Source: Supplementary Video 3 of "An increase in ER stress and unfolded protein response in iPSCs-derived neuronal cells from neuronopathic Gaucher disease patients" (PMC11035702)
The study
The authors differentiate human induced pluripotent stem cells (iPSCs) from a healthy volunteer (Control) and two type-3 Gaucher disease patients (GD3-1 and GD3-2, homozygous GBA1 L444P) into cortical neuronal cultures containing neuron-like and glial cells, and compare their biochemistry and calcium handling.

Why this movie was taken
It belongs to a set of six recordings testing calcium handling by the endoplasmic reticulum (ER). Living cells are loaded with Fluo-8, a calcium indicator dye (shown in grey, brighter when cytosolic calcium is higher). 10 mM caffeine, a ryanodine receptor agonist, is added during recording; in some recordings cells were pretreated with cyclopiazonic acid (CPA) to deplete ER calcium. The file has no specific caption; from its order it is probably a patient line (GD3-1 or GD3-2) without CPA, but this is unsure. Single confocal field, recorded at 2 frames per second. The time of caffeine addition and the scale are not given.

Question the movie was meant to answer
Does cytosolic calcium change when caffeine is added, in which cells, and with what time course?

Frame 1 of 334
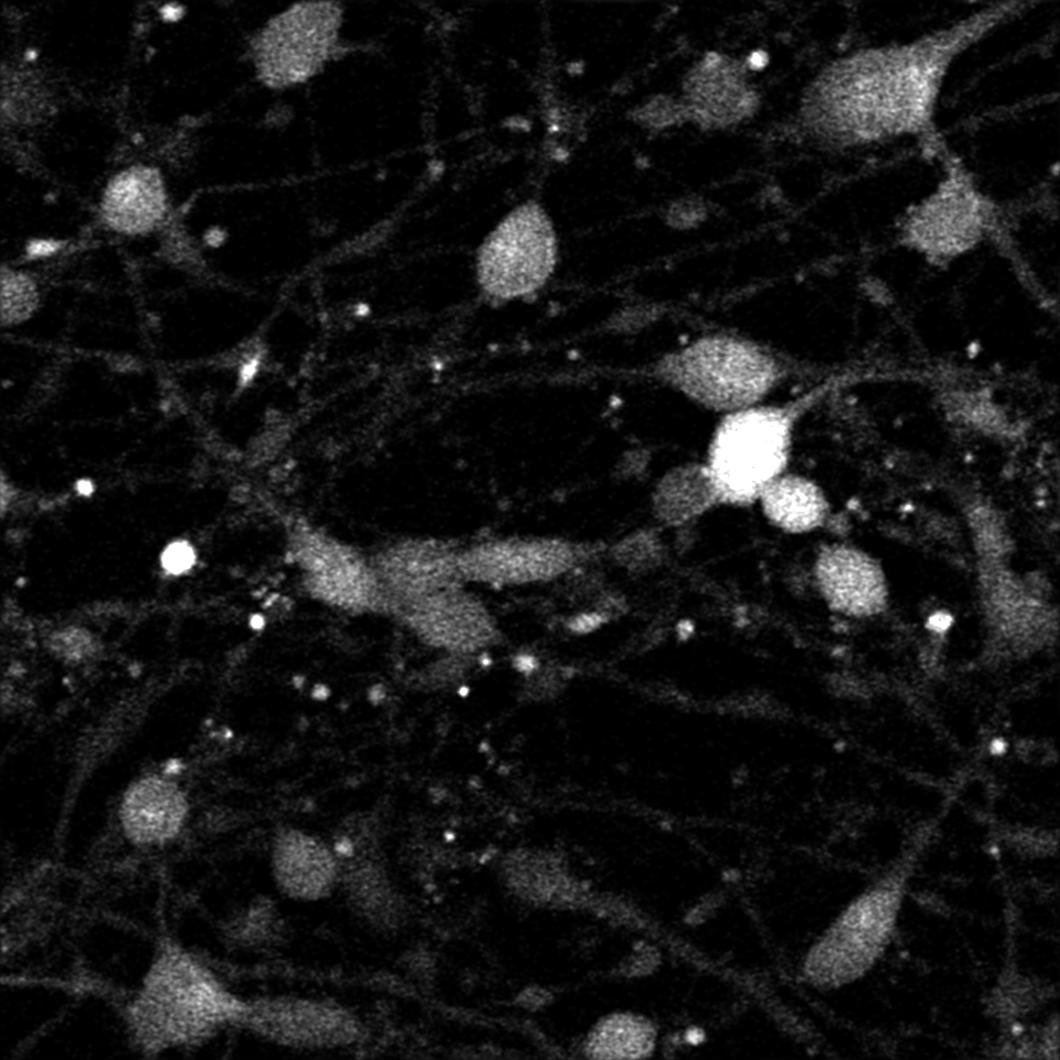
This culture mixes neuron-like cells, whose rounded or teardrop somata send tapering processes into a web of thin neurites, with flatter, elongated, dimmer cells that could be glia or progenitors; shape alone cannot settle which. In such cells, plasma-membrane and SERCA pumps hold cytosolic calcium near 100 nM, while SERCA loads the ER to several hundred micromolar. Ryanodine receptors in the ER membrane normally open when calcium rises nearby, amplifying signals that enter during firing. Caffeine sensitises these receptors so that they open even at resting calcium, and the size of the resulting Fluo-8 rise reports how full the store is and how many working receptors a cell has. In Gaucher cells, glucosylceramide accumulation has been reported elsewhere to sensitise ryanodine receptors, which makes this a pointed test.

Most cells now appear to be at rest: their somata share a modest, even Fluo-8 signal and their neurites are faint. One soma in the central cluster is saturated, and its emerging process is visible too, so it may be firing, calcium-overloaded or simply heavily dye-loaded; a single frame cannot distinguish these. The small, bright round bodies are probably debris or dying fragments. Fluo-8 is not ratiometric, so each cell must be judged against its own baseline.

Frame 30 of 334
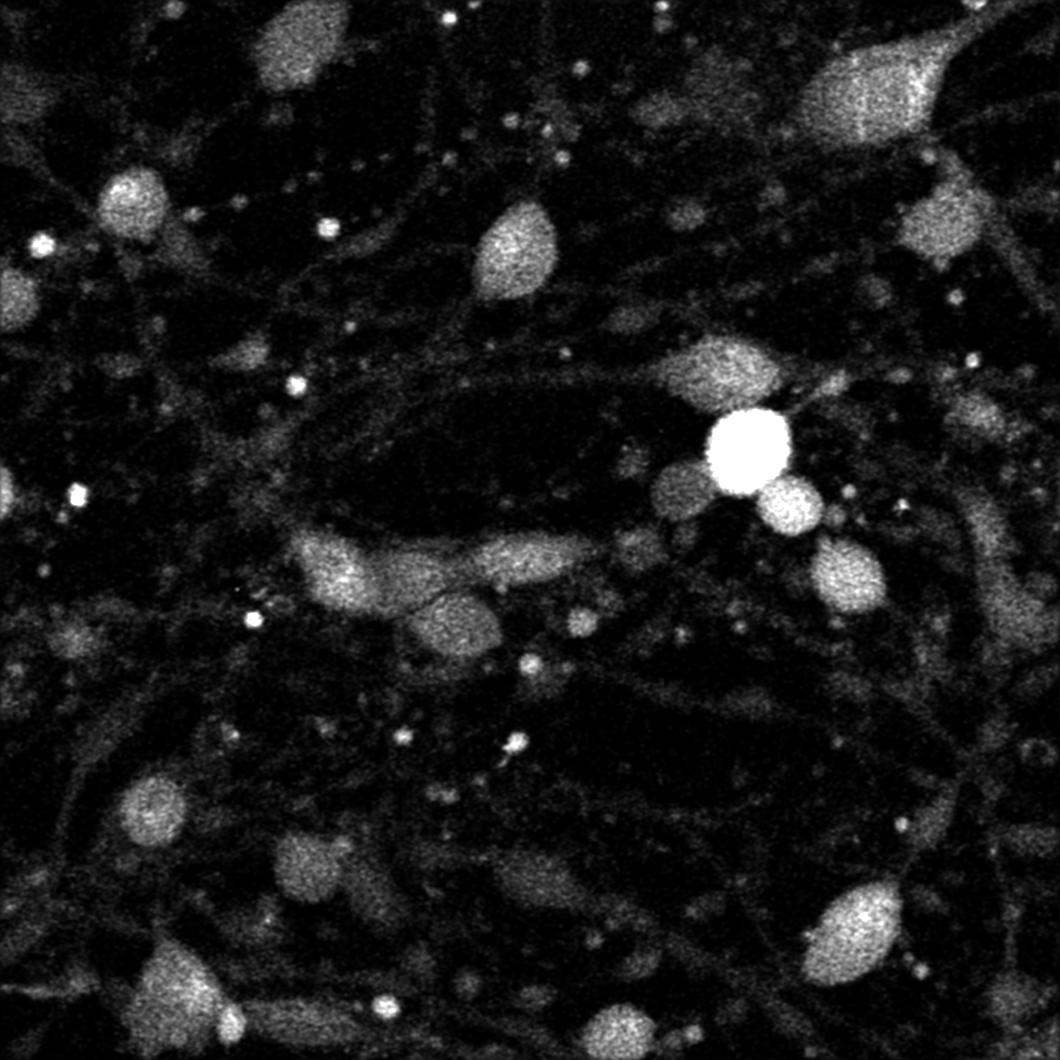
The culture is physically stressed about 10 to 15 s into the recording, but most cells do not yet release calcium on a large scale. Somata hold near-baseline Fluo-8 for roughly the first 10 s; then the whole layer jolts briefly and loose bright bodies shift or vanish, including the large one left of the elongated cell cluster, which supports reading them as debris. Fluid arriving with the caffeine is a likely cause, though the addition is not marked. One dim round cell beside the large upper-right neuron loses about half its Fluo-8 over the same seconds, perhaps by leaking dye or slipping out of focus.

Continuous neurites meanwhile give way to rows of discrete, round dots, and several somata become rounder, with cross-sections about a tenth larger although most barely brighten. Beading together with swelling is what other neurons do under osmotic or shear stress, when membrane tension gathers cytoplasm into droplets, so these are probably real shape changes; refocusing may contribute. The teardrop soma near the lower right brightens by about half in the last 2 s. Swelling should dilute its dye, so this is probably the first calcium rise. The saturated soma cannot report any further increase.

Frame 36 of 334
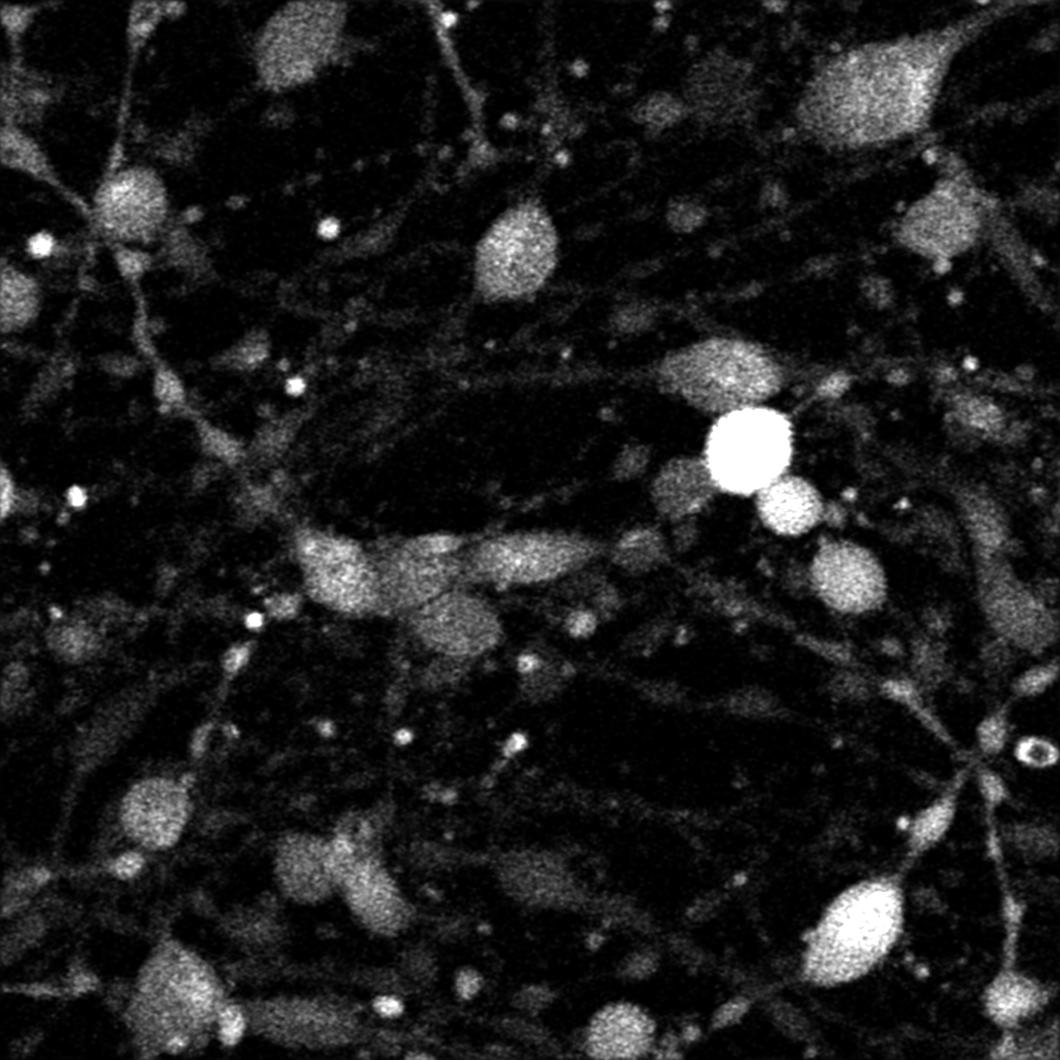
A subset of cells now raises cytosolic calcium, over about 3 s, while most somata stay at baseline. The teardrop soma keeps brightening together with its process, which bulges into varicosities, and a small round cell below the neurite crossing more than doubles its signal along with the varicose branch leading to it. Most neighbouring somata barely change, so a field-wide focus shift cannot explain the rise, which strengthens the earlier suspicion of an early calcium response. About a second later, processes beside the upper-left round soma brighten, but that soma does not, so they probably belong to another cell. An elongated cell in the lower left roughly triples its signal over the same few seconds. The round cell at the left edge creeps upward more slowly.

This climb over seconds is slower than the calcium entry of a single action potential and fits caffeine opening ryanodine receptors, with released calcium recruiting more. Swelling or shear could also admit calcium, and ATP released by the fluid disturbance, acting through IP3 in glia, could look similar. The stagger suggests uneven drug arrival or different thresholds rather than one spreading wave. Silent cells may have few receptors or depleted stores, or may simply respond later.

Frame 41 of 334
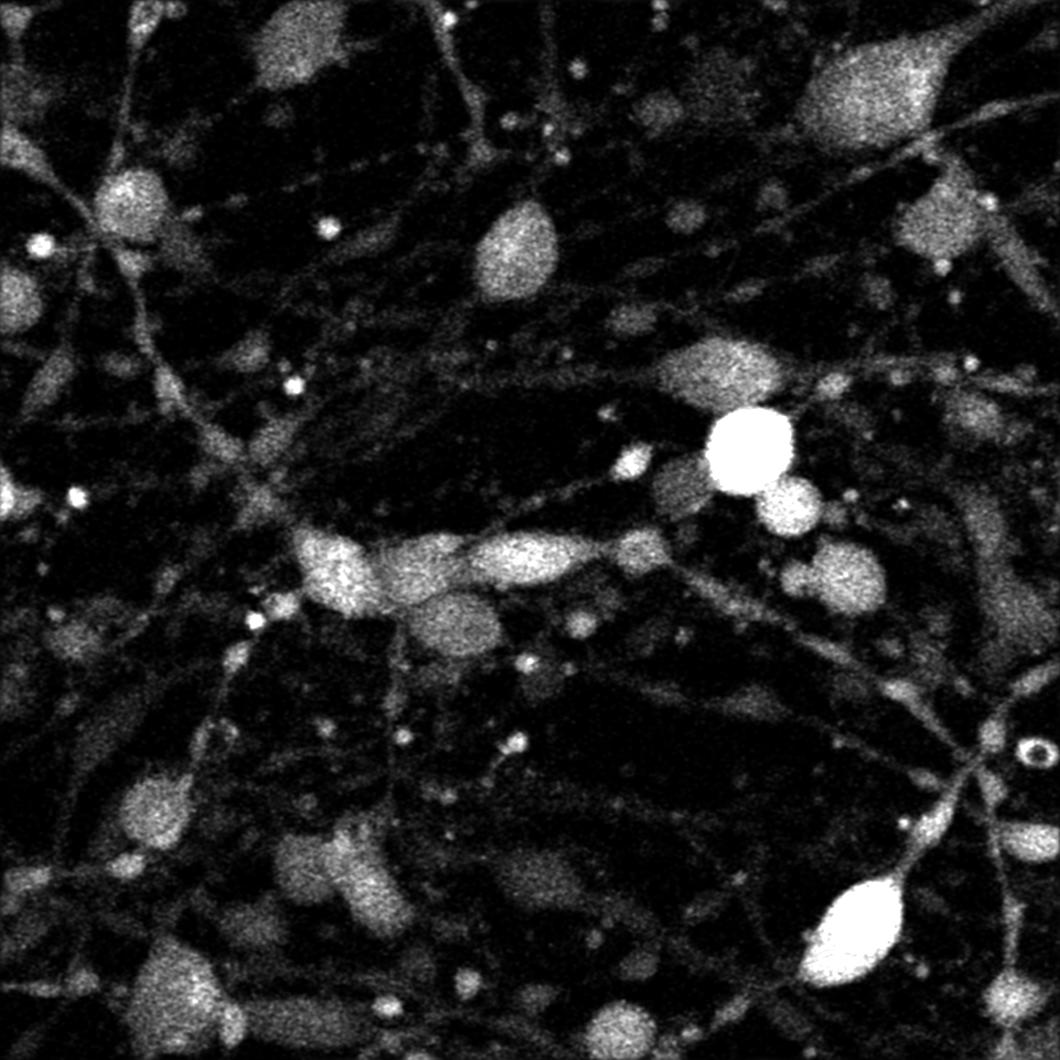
Calcium is probably still leaving the ER in the responding cells, and more cells are joining, though recruitment remains patchy. The teardrop soma climbs until its recorded signal clips, so its true peak is hidden; clipping is a limit of the recording and need not mean that Fluo-8 itself is saturated. A cell at the right edge, just below the neurite crossing, goes from barely visible to bright over about 1.5 s. In the central chain the small round cell at the end is already at more than twice its resting signal, slightly ahead of the tapered cell beside it, and the middle and far-end cells have begun to rise. The large upper-right neuron and the oval soma beside the saturated cell hold near baseline, so caffeine has not yet produced a uniform response.

Some processes, including the strand from the chain to the crossing, become clearer as they fill with calcium. Thin processes could show a rise early because they hold little cytoplasm per membrane area. Other neurites remain rows of sharp dots and somata remain swollen while large somata stay in view, which favours lasting beading from the disturbance over a change of focus.

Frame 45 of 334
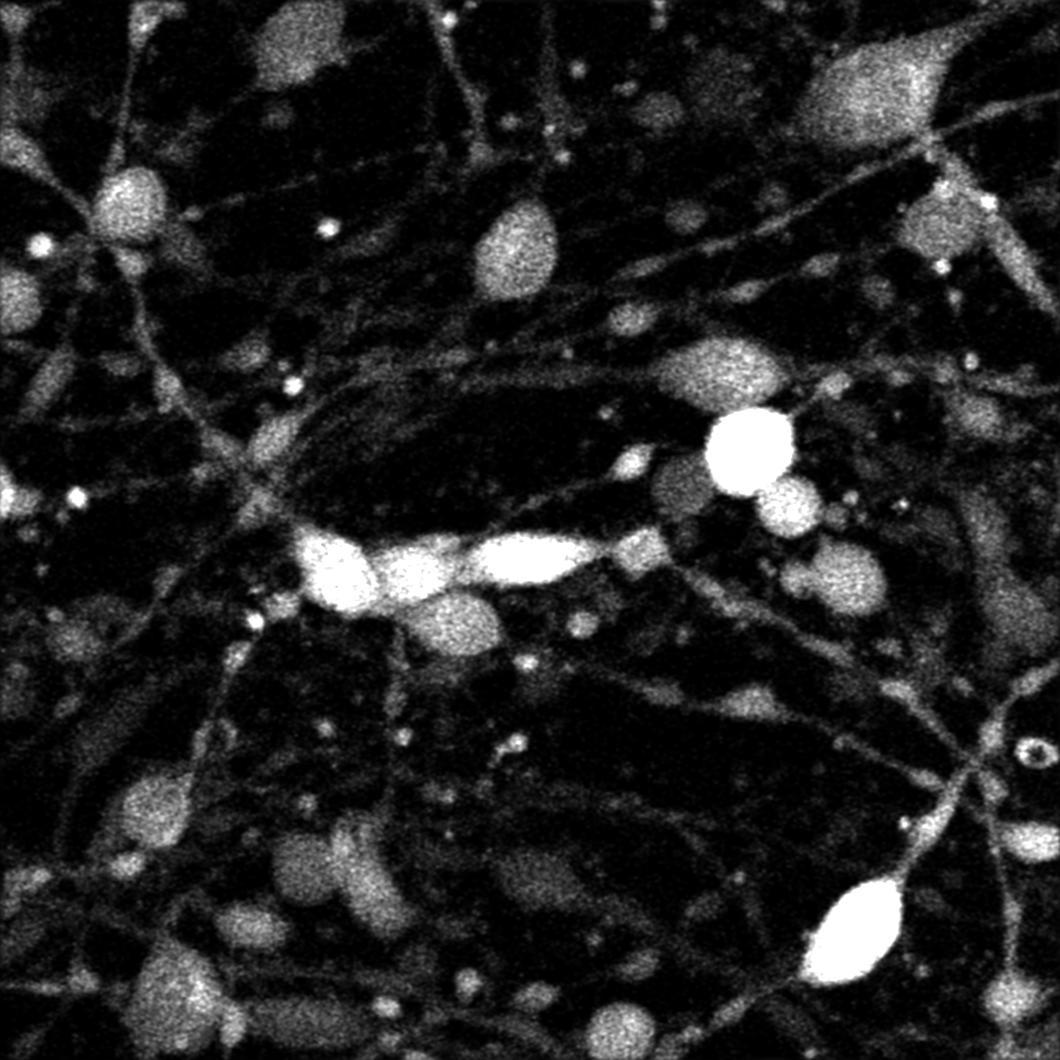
The cells of the central chain now release calcium strongly and almost together, which gives the clearest sign yet that contacting cells respond as a group. The tapered cell leads and clips within about 2 s; the far-end and middle cells reach their bright levels within about a second of each other. The far-end cell began its climb earlier but gradually, whereas the middle cell started later and rises most steeply, overtaking it relative to its own dim baseline. The soma tucked beneath almost doubles its resting signal and is still accelerating, and the small cell at the right end passes three times its own. With this order calcium is not simply passing from one end to the other. Similar caffeine thresholds and store filling could explain the near-synchrony, as could gap-junction coupling, which is known in immature neural cells; these frames cannot separate them.

Smaller spindle-shaped cells along the lower-right neurites and in the lower left also brighten, so recruitment is widening. The dim round cell beside the saturated soma and the large upper-right neuron stay near baseline, and the oval soma only begins to stir, which argues against focus as the cause of the chain's rise. The teardrop soma remains clipped, so its calcium has not visibly begun to recover.

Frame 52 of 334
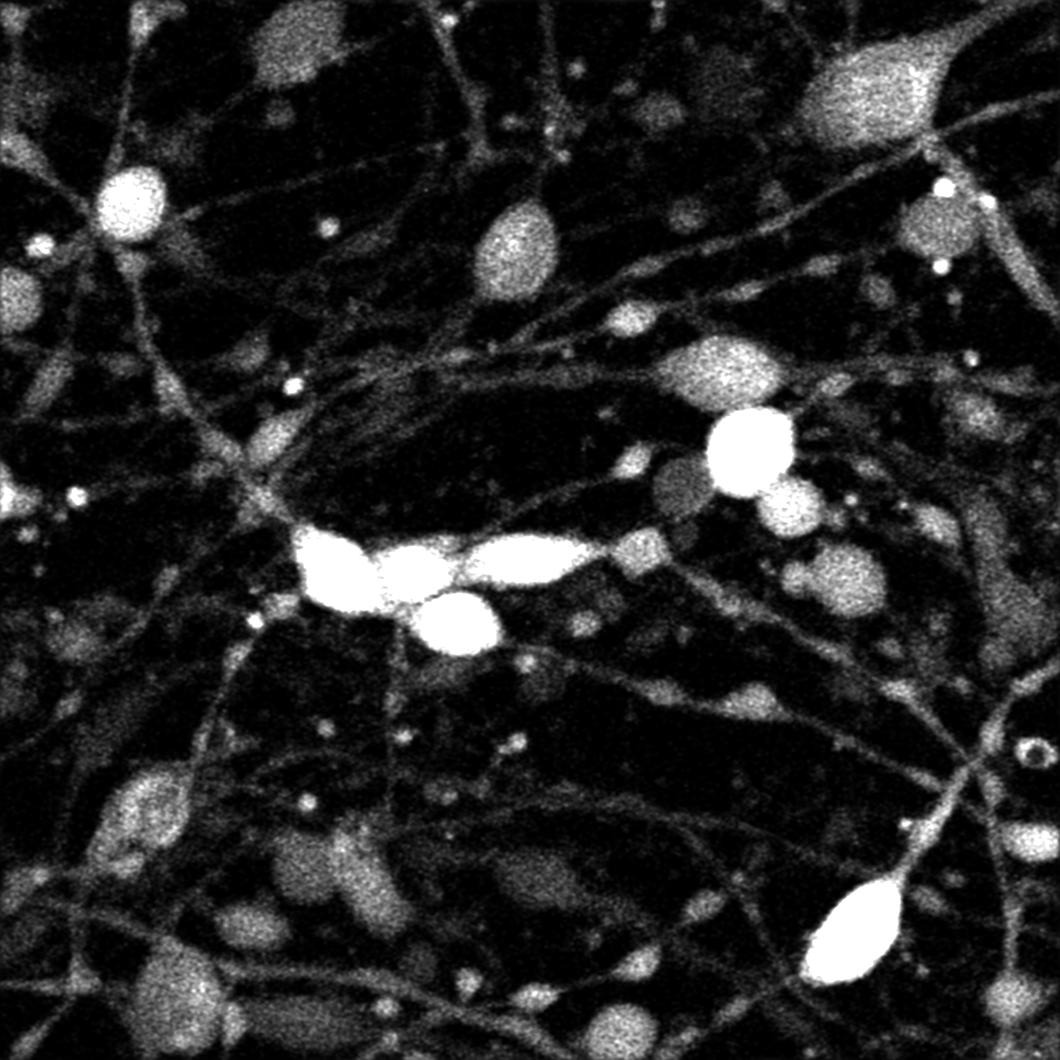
The soma tucked beneath the chain now joins the strong calcium release. It rose slowly at first, then climbs to clipping within about 1.5 s. A slow start followed by a steep climb fits calcium-induced calcium release, in which a small leak recruits more ryanodine receptors until release feeds itself. The small cell at the chain's right end levels off at more than three times its resting signal; it looks modest only because it starts dim, so it shares the group's response.

The upper-left round soma climbs over about 3 s. The process running beneath it had already been bright for several seconds and does not rise further, so the two probably belong to different cells, and an independent response to caffeine is likelier than a wave arriving along that path. The large upper-right neuron and oval soma have also begun a gradual rise, about a quarter to a third above rest.

The teardrop and chain somata remain clipped, hiding their peaks, but the teardrop's process has started to dim, although its varicosities are smoothing out as well. Neurites that had broken into dots are rejoining as continuous lines, so the beading appears reversible.

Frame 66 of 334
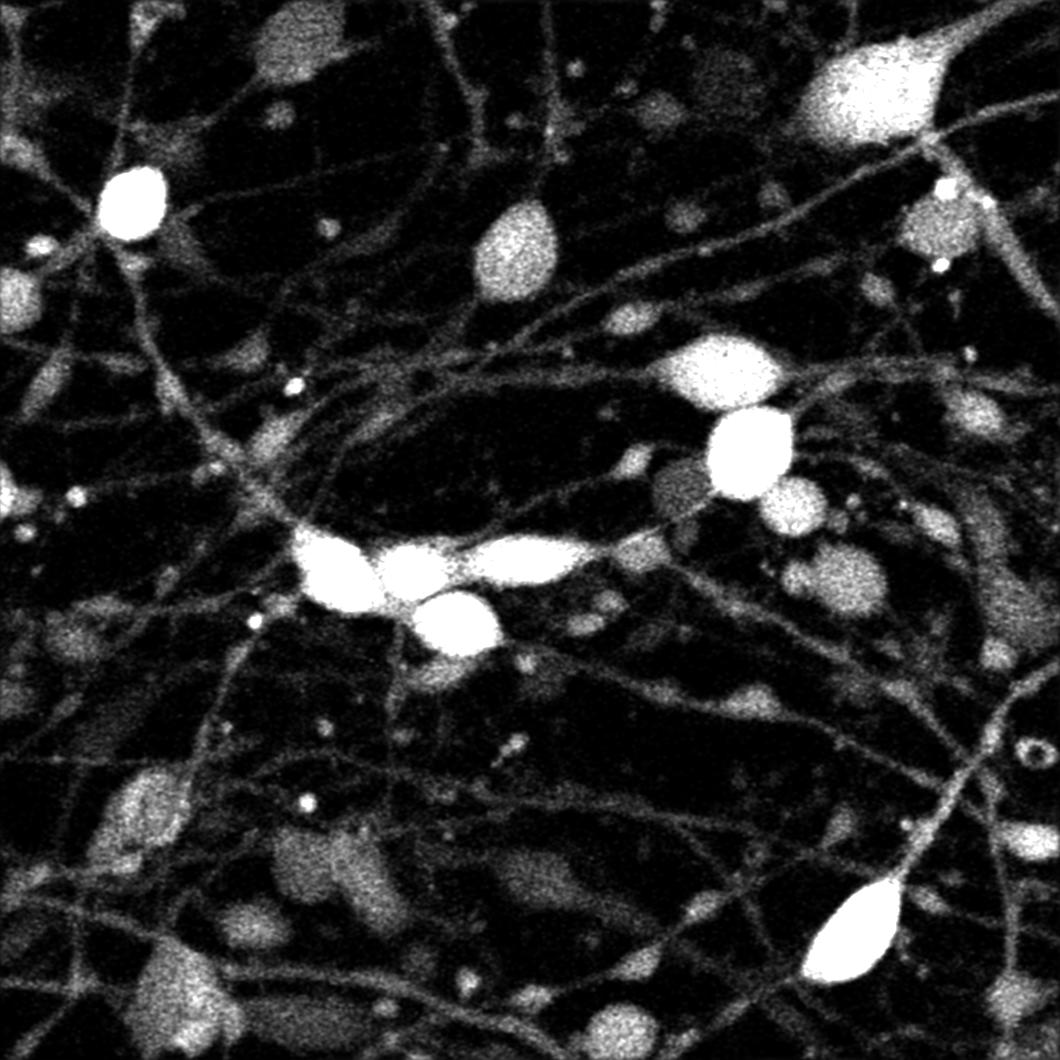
The late cells now release calcium, so the large upper-right neuron and the oval soma touching the saturated cell are slow responders rather than non-responders. Both brighten steadily over about 7 s and approach clipping by the end, without the steep climb seen in the soma beneath the chain. A gradual rise fits ryanodine receptors leaking into a cytosol with more volume or calcium buffering per unit of release, or a less filled store. Calcium entry during caffeine-driven excitation could add to it. The two cells climb in parallel though they are well apart, which favours a shared slow response over cell-to-cell spread. A thin curved cell beneath the lower chain soma also more than doubles its signal, and several further somata, such as the one below the upper-right neuron, the pear-shaped soma left of it and the left-edge cell, climb more slowly still.

The upper-left round soma completes its rise to clipping. Meanwhile the small cell at the chain's right end, several spindle cells and the teardrop's process dim, so in these thin, unclipped structures removal already outpaces release. The large chain somata stay fully clipped and cannot show whether they have begun to recover. The dim round cell beside the saturated soma remains silent.

